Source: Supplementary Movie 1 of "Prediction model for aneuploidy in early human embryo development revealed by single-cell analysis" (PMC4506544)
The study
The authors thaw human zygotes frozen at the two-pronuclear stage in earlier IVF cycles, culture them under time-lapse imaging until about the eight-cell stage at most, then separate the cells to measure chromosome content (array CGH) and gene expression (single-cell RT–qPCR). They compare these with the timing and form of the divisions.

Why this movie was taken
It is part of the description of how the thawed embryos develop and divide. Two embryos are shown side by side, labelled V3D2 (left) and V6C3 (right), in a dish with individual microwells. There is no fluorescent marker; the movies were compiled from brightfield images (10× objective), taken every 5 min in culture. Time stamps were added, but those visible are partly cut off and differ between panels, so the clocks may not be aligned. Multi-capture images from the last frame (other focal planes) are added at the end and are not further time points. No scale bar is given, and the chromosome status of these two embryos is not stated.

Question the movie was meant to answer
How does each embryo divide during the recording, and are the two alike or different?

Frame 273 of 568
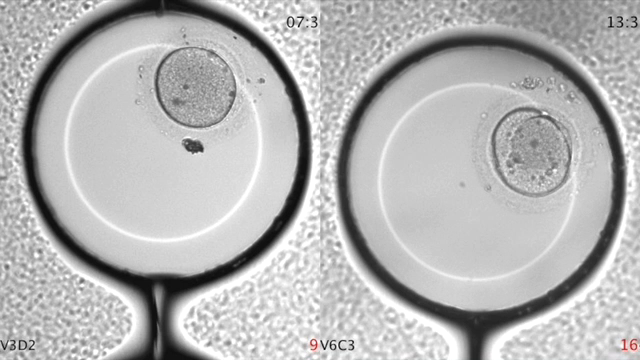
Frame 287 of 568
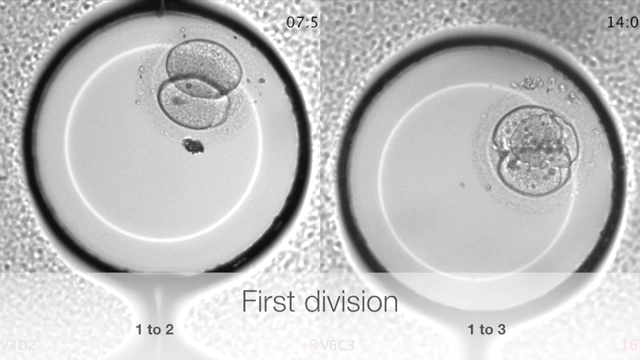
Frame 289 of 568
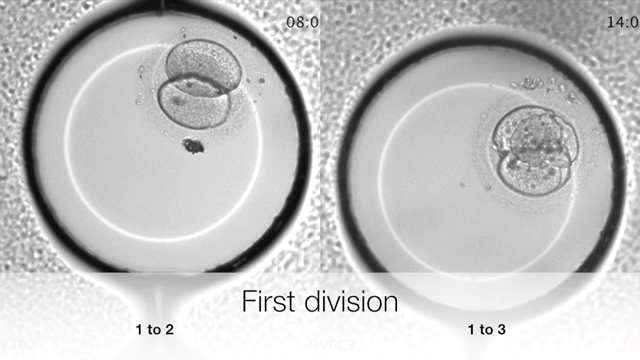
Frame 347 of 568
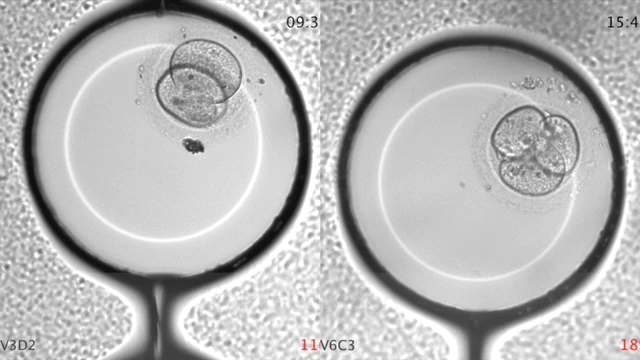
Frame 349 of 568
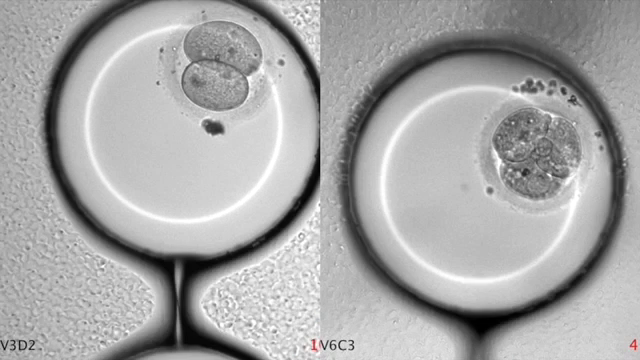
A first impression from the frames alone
The "1 to 3" cleavage may be built in steps, with one transverse partition first and a second cleft through the upper part later. Seen: V6C3 distorts at frames 273-275. At frames 287-289 one transverse band separates a lower cell from an upper mass that is folded but undivided in this plane. Only by about frames 308-324 does the upper mass appear as two cells. Known: a tripolar spindle is expected to specify its furrows at about the same time, whereas a bipolar furrow followed by a second, delayed furrow suggests a different spindle layout or cortical instability. Inference: the notes favour a tripolar spindle, but a delay of roughly half an hour or more leaves room for sequential partitioning. If the second cleft lacks its own chromosome set, one of the three cells could be poorly supplied or lack a nucleus. The apparent delay could also be a second furrow hidden by tilt.

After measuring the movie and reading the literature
Three-way split starts together, not in steps
In the one human embryo here that divides straight from one cell to three, the surface notches on all sides begin within about ten minutes of each other, so the second split does not start late, although this flat view cannot show when it finished.

What cannot be tested comes first. No spindle or DNA was imaged, each time point has one focal plane, and the ploidy of V6C3 is not given in the passages read. The claim kept is narrow: in this one zygote (1 of 1 one-to-three zygote cleavage available), the surface notches start within about ten minutes of each other.

The first reader saw a transverse partition, then a split of the upper half perhaps half an hour later. The stills give that impression. The complete set of 5-minute pictures does not support a late start.

The zygote distorts at frame 273. The left and upper-right edges sink in step: 3.4 and 3.4 pixels at 273, 5.4 and 5.2 at 276, 7.8 and 7.8 at 279, with noise of 0.7. Measured as separate notches, left, upper right and lower right are 3.6, 3.2 and 2.4 pixels at 273 and 5.4, 6.4 and 4.4 at 276. The transverse band becomes dark only at about 284-285. The right lobe has a stable outline from 282, and enlargements show it bordering the rest of the cell before the band crosses.

Some measurements go the other way. The upper-right notch stays shallow, 0.9-1.9 pixels at 294-306, and deepens only at 309-323. A control inside the right lobe is unquiet at 273-279, so two distinct right notches are secure only from about 282. A looser edge setting makes the upper-right values unreliable, and a darkness test of the cleft was uninformative. The cleft is not visible at mid-height between about 285 and 300. I therefore raise the chance that the upper cleft closed later, having started on time, to about 27%.

My preferred reason for the apparent delay is overlap: a dark lobe with a sharp edge slides off the cleft over roughly 285-312. That it covers a finished cleft is inferred.

Elsewhere, one Movie 3 blastomere dividing into three shows notches on both sides within one picture and three lobes within about 10 min, by eye. Movie 2's 1-to-4 division cannot be ordered.

The source paper uses this movie as its example among 17 one-to-three embryos and tabulates first cytokinesis at a median 22.5-25 min in abnormal dividers. The nearest opened paper records three cleavage furrows in human tripolar mitosis; others separate instant three-way from rapid successive division. Empty cells after multipolar division are known in cow and untested here. What remains is a small timing detail in one embryo of a known event.

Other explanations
1. Notches start together but the upper cleft closes later, by 10-30 min (about 27%). For: shallow upper-right notch at 294-306, deepening at 309-323. Against: the dark material has a sharp moving edge, like an overlying lobe, and silhouette depth also depends on orientation.
2. Bipolar division then a second furrow that starts late (about 5%). Against: the upper-right indentation is present by 273-279, before the transverse band.
3. A transient fourth lobe resorbed into the upper-left cell (about 6%). For: a dark three-sided lobe at 276-294 that shrinks by 306. Against: overlap gives the same picture; the focal series shows three cells.
4. Splice, drift or repeated frames: not the cause; regular 5-min updates and a static well.
5. A cell lacking chromosomes: untestable here.

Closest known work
Nearest: PMC5575028 (opened in passages): human tripolar mitoses on time-lapse, "demonstrating 3 cleavage furrows", with matching chromosome loss. Same event type; left over here is only a 5-minute notch timing in one embryo.
PMC11180787 (opened, 22): instant 1-to-3 versus fast 1-to-2-to-3 within 5 h; V6C3 fits instant.
PMC10544495 (opened, 32): multipolar versus precocious division.
PMC9643329 (opened, 26): multipolar segregation in live human first mitosis.
PMC11199590 (opened, 27): five multipolar segregations, one with direct cleavage.
PMC9528162 (opened, 29): bovine multipolar zygotes with anuclear blastomeres, shown with DNA data.
PMC5132229 (abstract listing only, 31): direct unequal cleavages in 26.1% of embryos.

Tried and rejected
The sequential reading from sampled stills, after every 5-min picture was enlarged (5, 9, 37). A wrongly centred polar map of V3D2 (13), redone (20). Edge tracing in V6C3 after about 288 jumps between overlapping outlines. Separate-notch test (36): supports early left and lower-right notches; upper-right early but shallow, setting-dependent, and with an unquiet control at 330 degrees before 282. Cleft-darkness test (36): uninformative. Fourth cell in the focal series: looks like overlap (10). Nuclei not reliably visible.

